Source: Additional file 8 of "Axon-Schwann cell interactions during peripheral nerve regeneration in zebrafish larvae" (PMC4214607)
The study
The authors cut the posterior lateral line (pLL) nerve of living zebrafish larvae with an electric pulse, between the ganglion and the first neuromast, and follow axons, Schwann cells and their targets afterwards.

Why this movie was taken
It films a larva with only part of its Schwann cells. The ErbB inhibitor AG1478 (3.5 µM, 24 to 58 hpf, then washed out) lets Schwann cells populate the trunk but not the tail. The nerve was cut at 3 dpf. Triple transgenic neuroD:EGFP/foxD3:GFP/Cxcr4:mCherry: pLL nerve and Schwann cells are both shown in yellow, so colour does not separate them; neuromasts and the interneuromastic cells between them are red. The caption says two isolated glial cells lie distal to the axons at the start. Single merged panel; time-lapse from 26 to 35 h post neurectomy, 46 frames (about 12 min apart if evenly spaced; interval not stated). Probably confocal maximum projections. No scale bar or clock; orientation not stated.

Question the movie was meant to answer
How do cut pLL axons behave in territory lacking a continuous line of Schwann cells?

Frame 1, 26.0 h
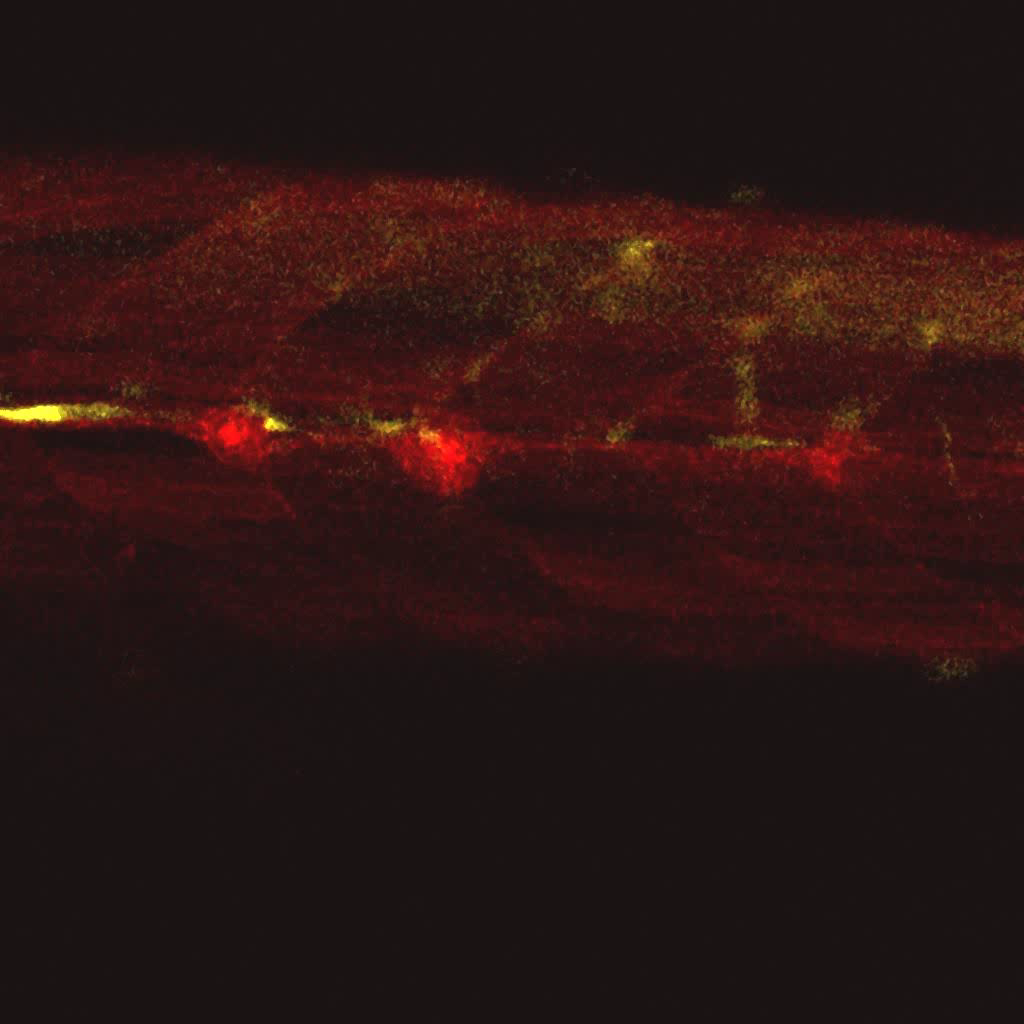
The posterior lateral line is a mechanosensory system. Neuromasts in the skin hold hair cells that detect water movement, and afferent axons running along the horizontal myoseptum carry their signals to a ganglion behind the ear. Schwann cells normally line this nerve, and interneuromastic cells link the neuromasts into a chain. From other work, the cut-off axon pieces degenerate within about a day, and the stump then regrows along stripes of surviving Schwann cells [PMC12848573]. Here early ErbB inhibition, which blocks the signalling Schwann cells need to migrate along axons, has left the tail without that continuous track, so the movie tests what regrowing axons do where it stops.

At 26 h the nerve is only partly restored. The GFP-labelled nerve enters from what is presumably the trunk side as a thick bundle and tapers to a faint tip short of the first neuromast. Beyond it, Cxcr4:mCherry shows three neuromasts and a thin interneuromastic strand, so the targets and a possible substitute path survive. The bright GFP-positive body just beyond the first neuromast is probably one of the two isolated glial cells. The second is uncertain: it could be the dimmer body before the second neuromast or the elongated signal before the third, because both are no brighter than patches elsewhere in the flank that may be pigment autofluorescence. With axons and glia sharing one label, axon remnants cannot be excluded either.

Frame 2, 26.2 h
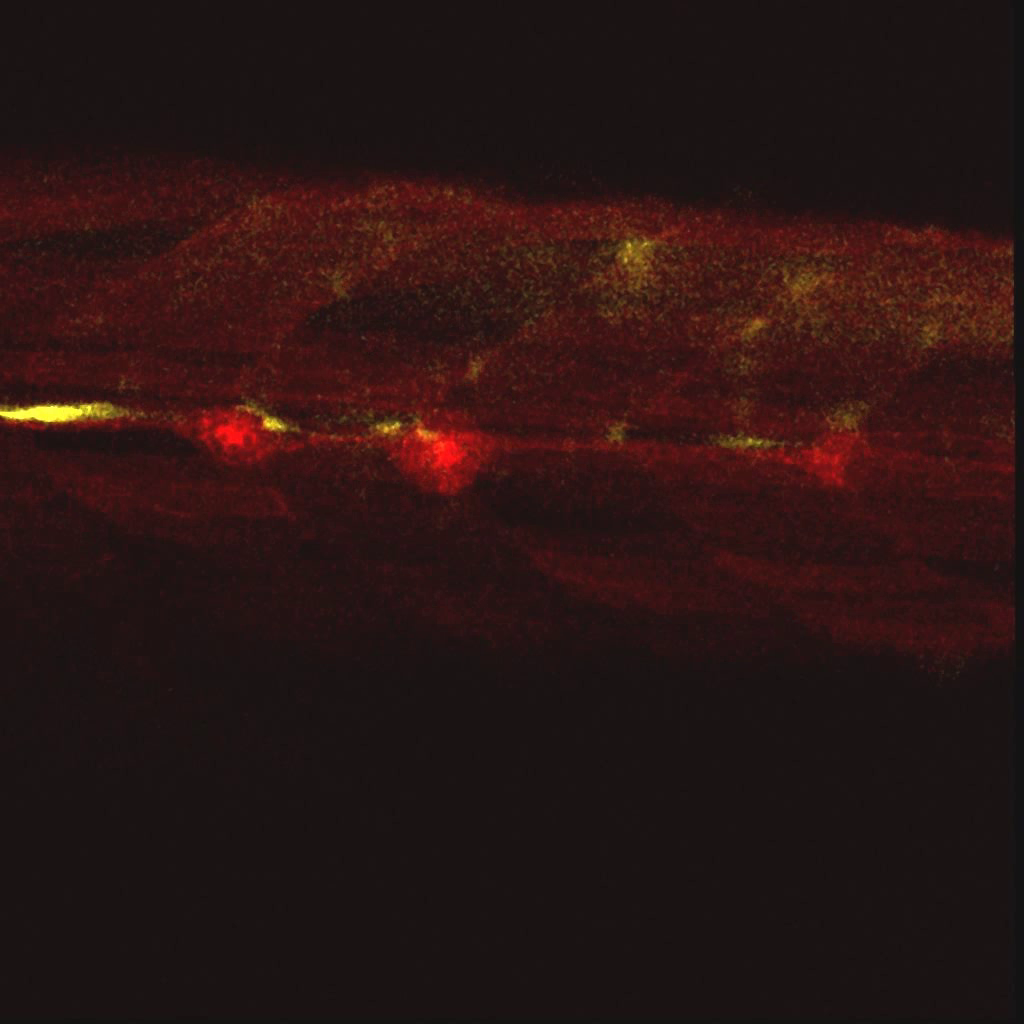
The leading end of the regrowing nerve is filling out rather than clearly advancing. The nearer half of the faint taper is now as strongly GFP-labelled as the bundle behind it, a gain of about half a neuromast width, yet the dim tip ahead has hardly moved and still stops short of the first neuromast. More axons, or a Schwann cell travelling with them, may have moved into ground already held by a few thin processes. The shared label cannot separate these, and a small focus change could also contribute.

The GFP-positive body just beyond the first neuromast keeps its length and place, as does the dimmer one before the second, so neither is visibly reaching toward the nerve and the gap is still unbridged. The fainter vertical process running from the dorsal side toward the myoseptum, and a fine process beyond the third neuromast, dim together; that suggests a shift in focal depth rather than retraction. The neuromasts and the interneuromastic strand persist unchanged.

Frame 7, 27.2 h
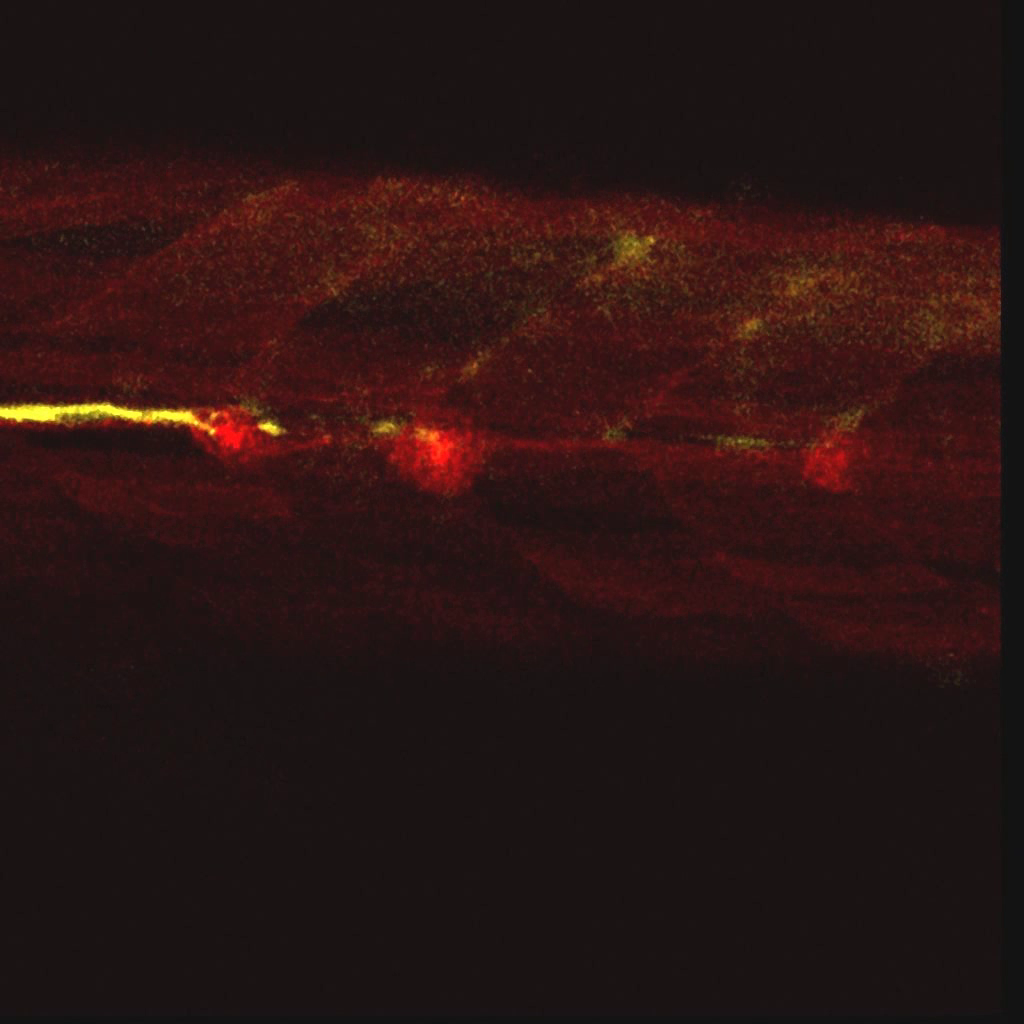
The regrowing nerve has crossed the gap to its first target and is now exploring it. The GFP-labelled front barely moves at first, then between about 26.4 and 26.8 h extends roughly one neuromast width to reach the neuromast's near edge, filled in behind by a strong, continuous bundle. It slows there, and by 27.2 h its end splits into fine processes over the neuromast, consistent with growth cones meeting a target and leaving the fascicle to sample it. Synapses cannot be judged here.

No separate GFP-positive cell was visible in the gap, so the axons probably did not need a pre-placed Schwann cell for this short step. Attraction by the neuromast, the interneuromastic strand, or glia travelling within the bundle could each have helped. The presumed glial cell just beyond the neuromast stays put and unjoined, as does the one before the second neuromast.

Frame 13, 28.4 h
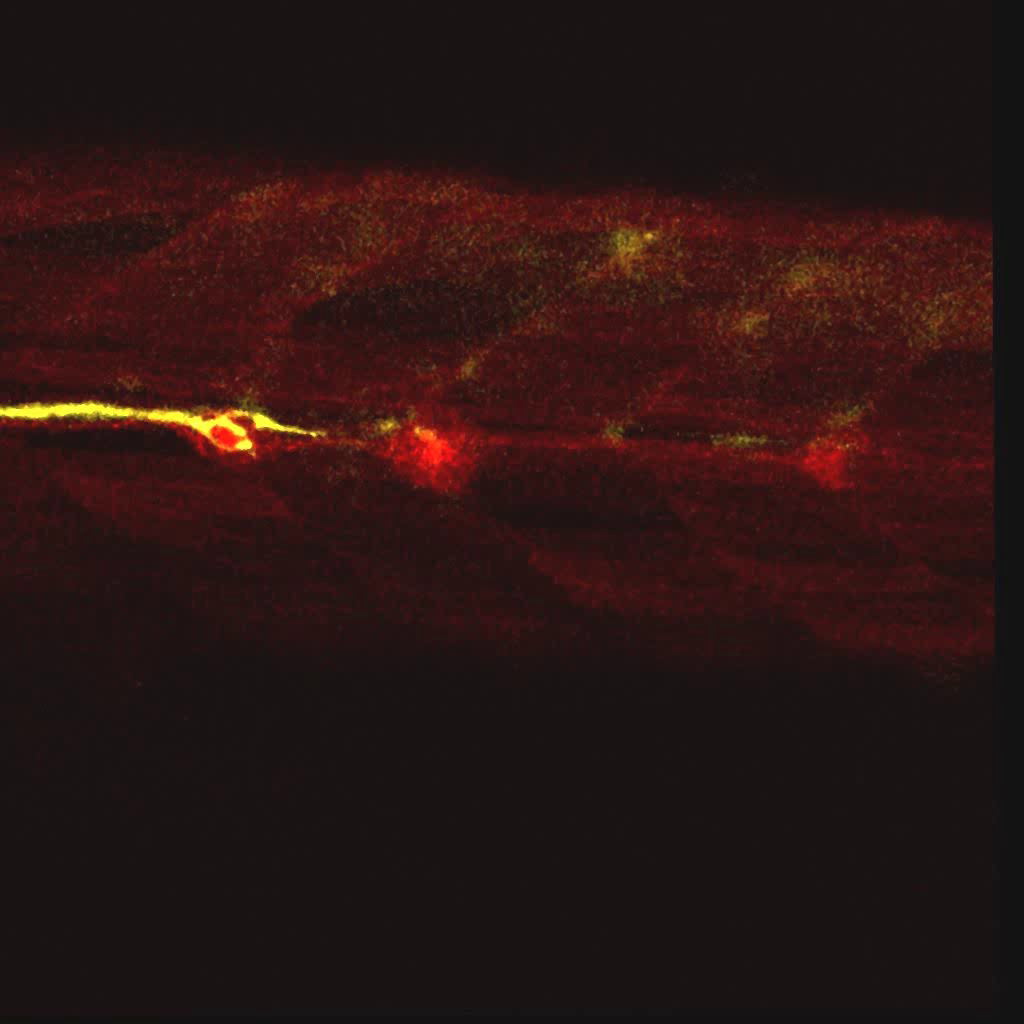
The regrowing nerve is doing two things at once: wrapping its first target and sending a branch past it. From 27.4 to 27.8 h, GFP-labelled processes run along the near side and underside of the neuromast, curling into an almost closed ring around its Cxcr4:mCherry-positive centre. Such a ring is consistent with sensory axons arborising beneath hair cells, though contact is not proof of synapses.

Meanwhile, a branch over the neuromast's upper edge joins the presumed glial cell beyond it by about 27.8 to 28.0 h. Only then, from 28.2 h, does a thin process emerge from that cell's far side, reaching about halfway to the second neuromast by 28.4 h, its tip converging on the interneuromastic strand. This order suggests axons used the isolated cell as a stepping stone, then perhaps the strand as substrate. With the shared label, the cell itself could instead be extending the process. The body before the second neuromast remains unjoined.

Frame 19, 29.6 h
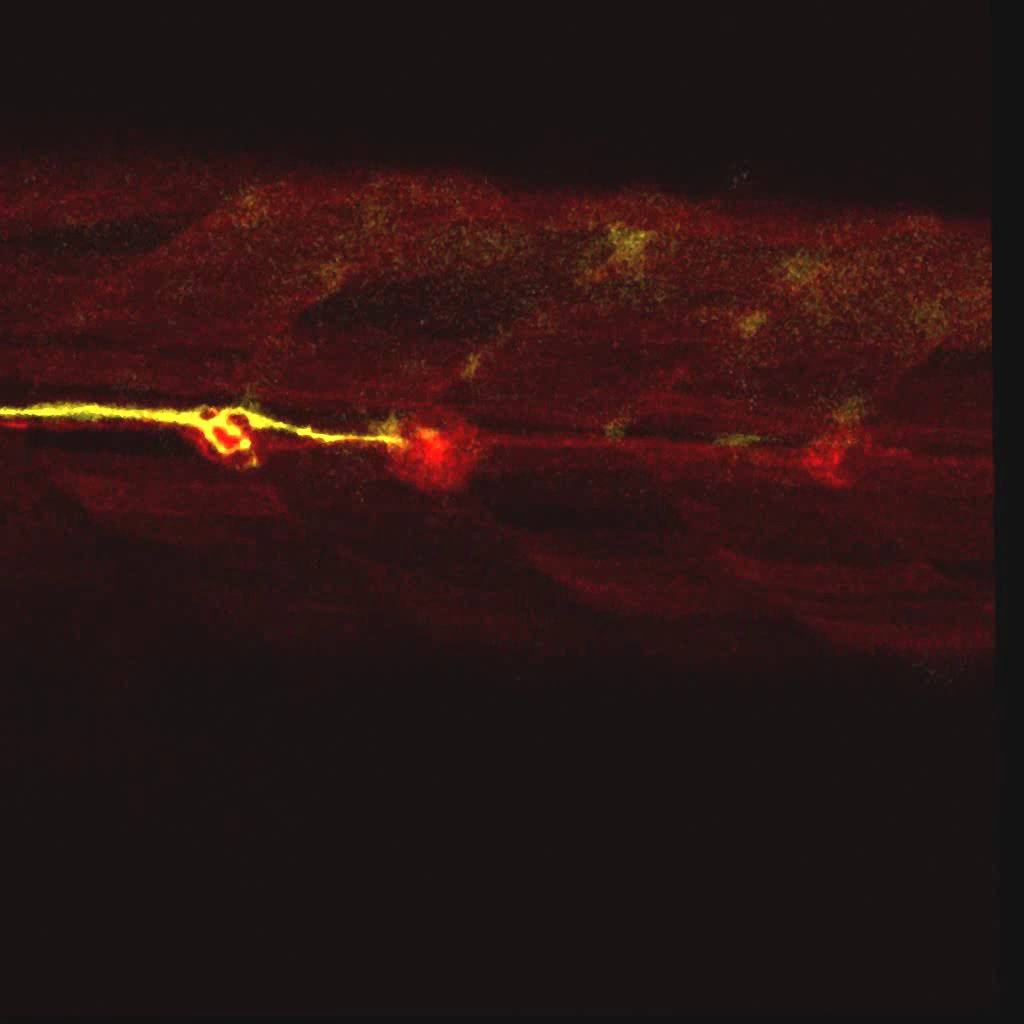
The regrowing nerve has reached its second target. The thin process paused from 28.4 to 28.8 h while it thickened and its tip became blunter, then advanced from about 29.0 h and met the near edge of the second neuromast at 29.4 to 29.6 h. The pause may reflect a growth cone testing its substrate while other axons or glia joined behind it. No separate GFP-positive cell was visible in the stretch just crossed, and the tip kept to the line of the interneuromastic strand, so the strand or cues from the neuromast may have guided it, unless glia travelled within the process.

The tip passes just below the faint GFP-positive body beside this neuromast, which neither moves nor brightens. Nothing in its behaviour marks that body as a glial cell taking part; the elongated signal before the third neuromast is an equally plausible second isolated cell. At the first neuromast, the loops become more elaborate, suggesting that arborisation continues while the nerve extends.

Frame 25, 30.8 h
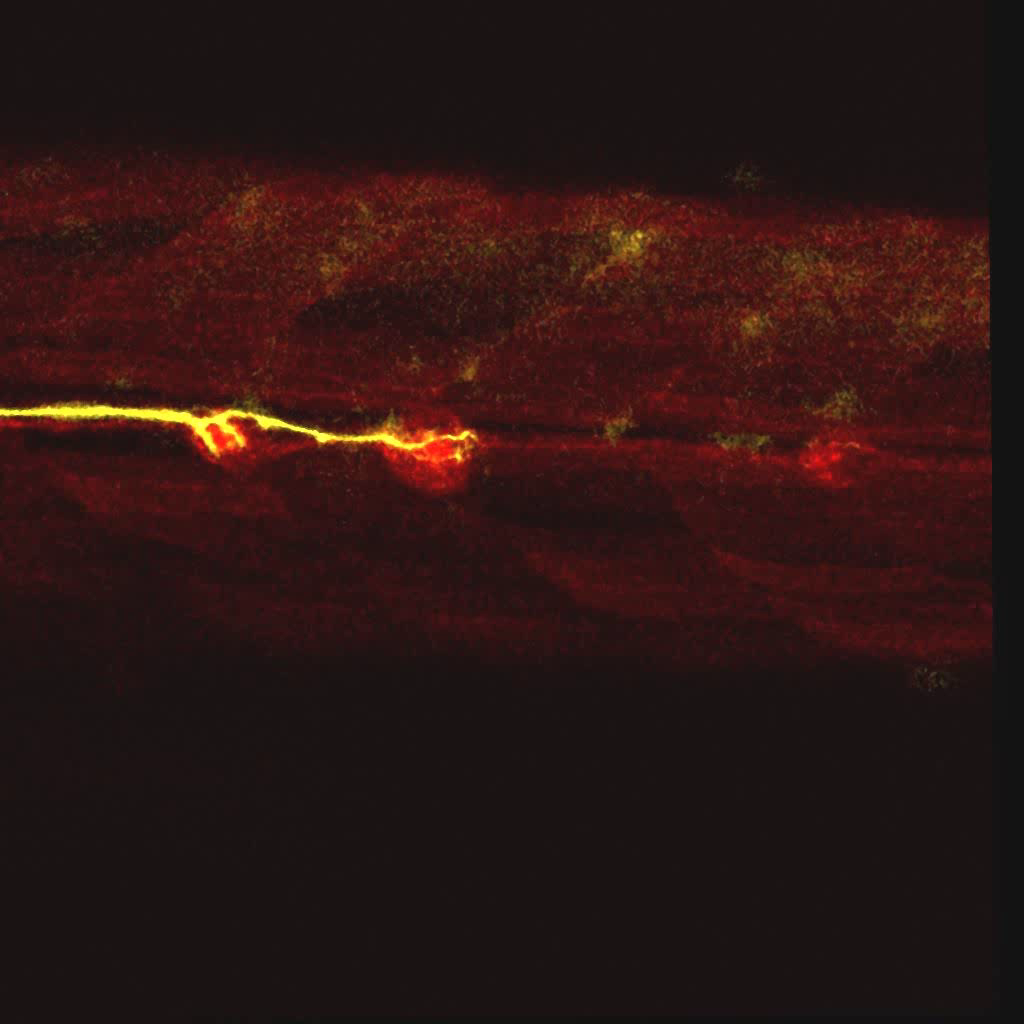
The regrowing nerve is now invading its second target while it remodels its arbor at the first. The front lingers at the second neuromast's near edge, where it first splits into short prongs at about 30.0 h; the fork spreads over the neuromast from 30.2 to 30.4 h, its upper arm meeting a faint GFP-positive spot that was there before the nerve arrived. By 30.6 to 30.8 h, GFP-labelled branches span the Cxcr4:mCherry-positive cluster, and one hooks at its far edge. This repeats the stall, then branching, seen at the first neuromast, so local target cues probably trigger it. No process yet extends along the strand beyond, and the elongated signal before the third neuromast remains unjoined.

At the first neuromast, the distal spur thins to a separate dot by 30.2 h that then fades, and the far side of the loop weakens until two prongs dominate by 30.8 h. Retraction or pruning of exploratory branches is likely, though processes leaving the focal volume could contribute. Just beyond, the nerve carries a swelling, about twice as thick as the stretch after it, where the presumed glial cell lay before the nerve arrived. That cell has therefore probably stayed in place within the nerve. The stable supply bundle argues against general degeneration.

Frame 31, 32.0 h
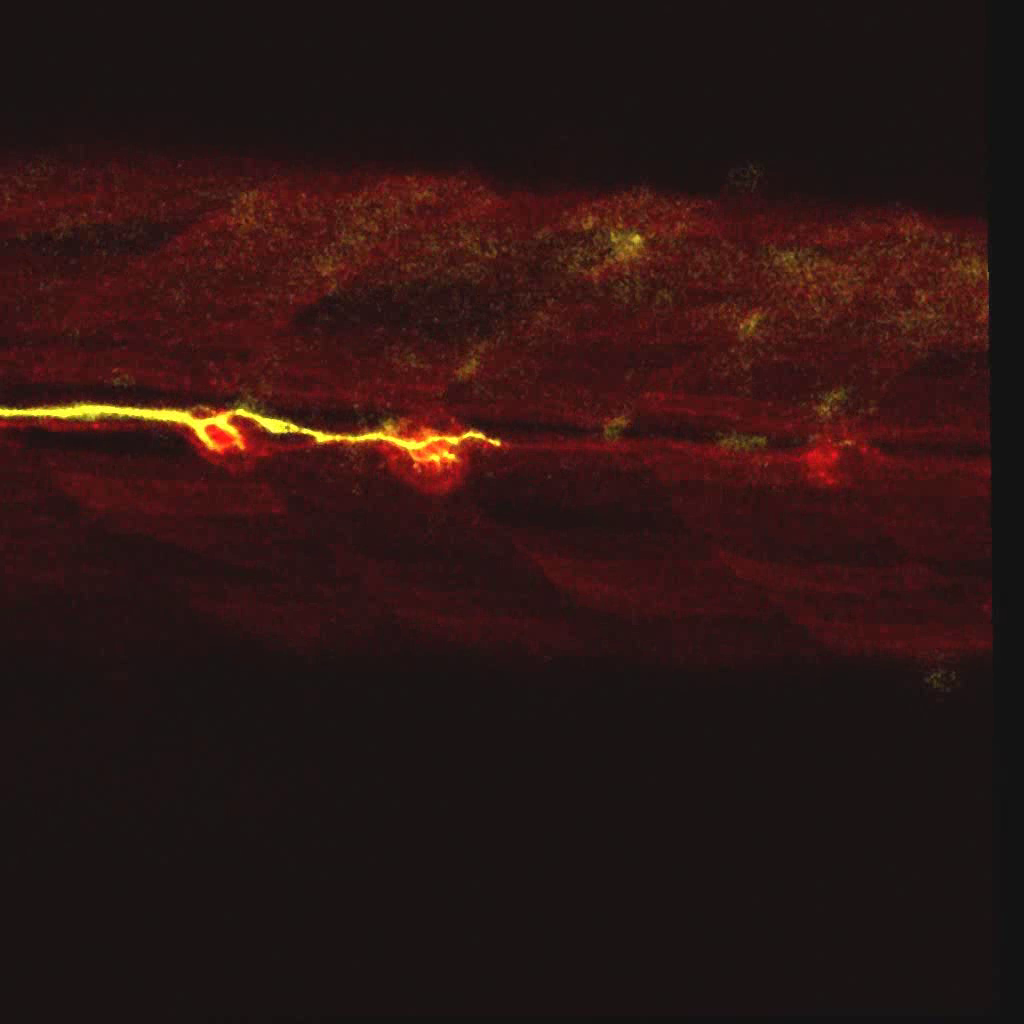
The regrowing nerve now leaves its second target while a loop forms over it. A thin GFP-labelled process emerges past the neuromast's far edge at 31.0 h and reaches about a third of a neuromast width beyond it by 31.2 h. It then makes little net progress, and by 32.0 h it is stronger and blunt-tipped. This resembles the earlier pause between the first two neuromasts, so the leading growth cone is probably probing while cytoplasm, further axons or glia fill in behind. The tip lies on the interneuromastic strand, with no separate GFP-positive cell visible just ahead; the elongated signal before the third neuromast remains far off and unjoined.

On the second neuromast, branches curve into a nearly closed loop by 31.4 to 31.6 h, which partly reopens by 32.0 h. At the first, the arbor keeps its two prongs, their tips joined only by faint label, much as at 30.8 h, so neither further pruning nor repair is evident there. Sustained target contact therefore accompanies outgrowth, perhaps through different axons.

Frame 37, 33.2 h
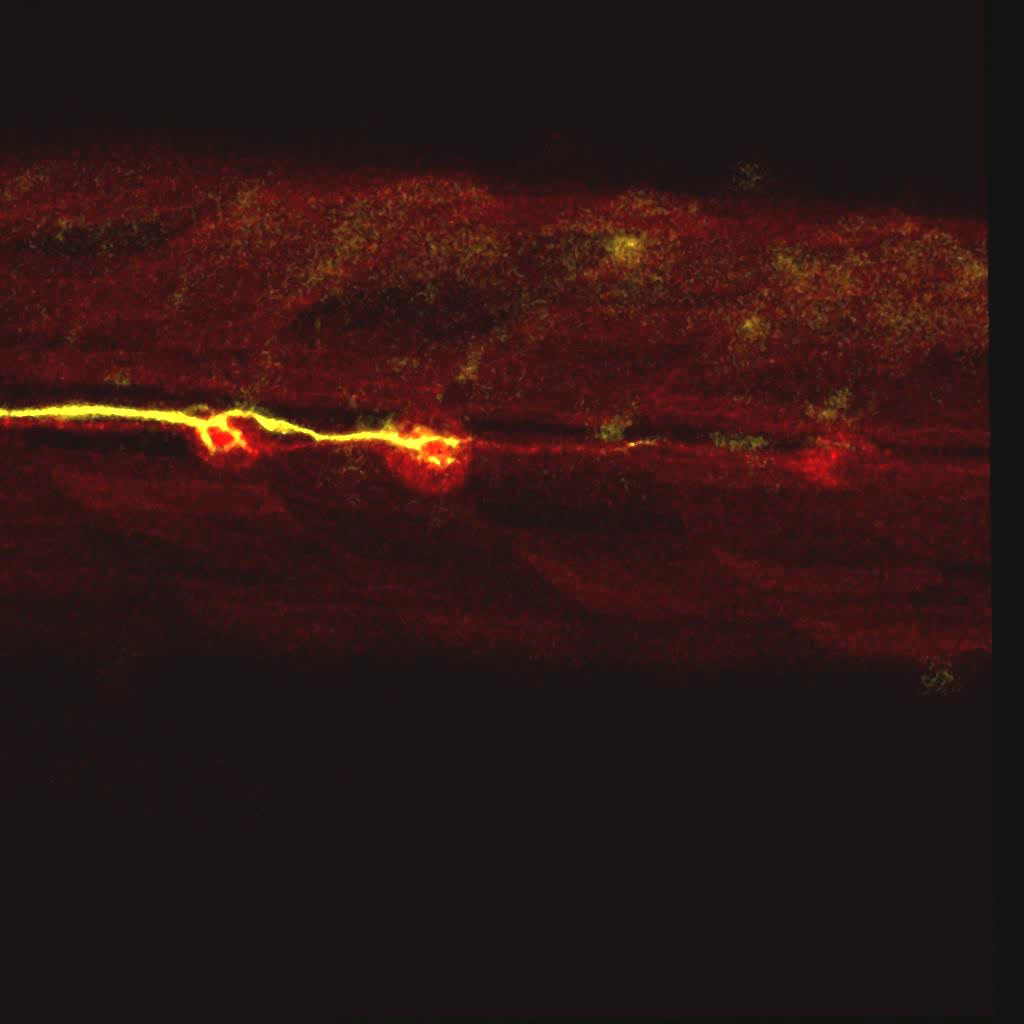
A very thin leading process is now travelling along the interneuromastic strand, in an uneven run. The blunt tip of 32.0 h gives way to a fine, beaded GFP-labelled thread that covers a little over one neuromast width by 32.4 h. From 32.4 to 32.8 h one bright bead stays put while the tip beyond it creeps forward by less than a third of a neuromast width. The tip then gains about half a neuromast width and lies just past halfway to the third neuromast by 33.2 h.

The stalk can be followed back to the second neuromast until about 32.8 h, growing fainter as the tip extends, and by 33.2 h most of it has sunk to background, leaving the bright end looking detached. Because the end came out of a continuous thread, this is probably a growth cone on an axon stretched too thin to detect, although breakage or a small migrating glial process remains possible. The pause at the neuromast's far edge therefore did not leave a lasting thick bundle here. That fits growth without accompanying glia, with the strand as likely substrate.

The tip passes beneath a stationary faint GFP-positive patch without visibly joining it, and the elongated signal ahead remains unjoined. On the first neuromast the loop is open at 32.4 to 32.6 h and joined again by 33.2 h, so its branches are still being rearranged; the second neuromast keeps a loop.

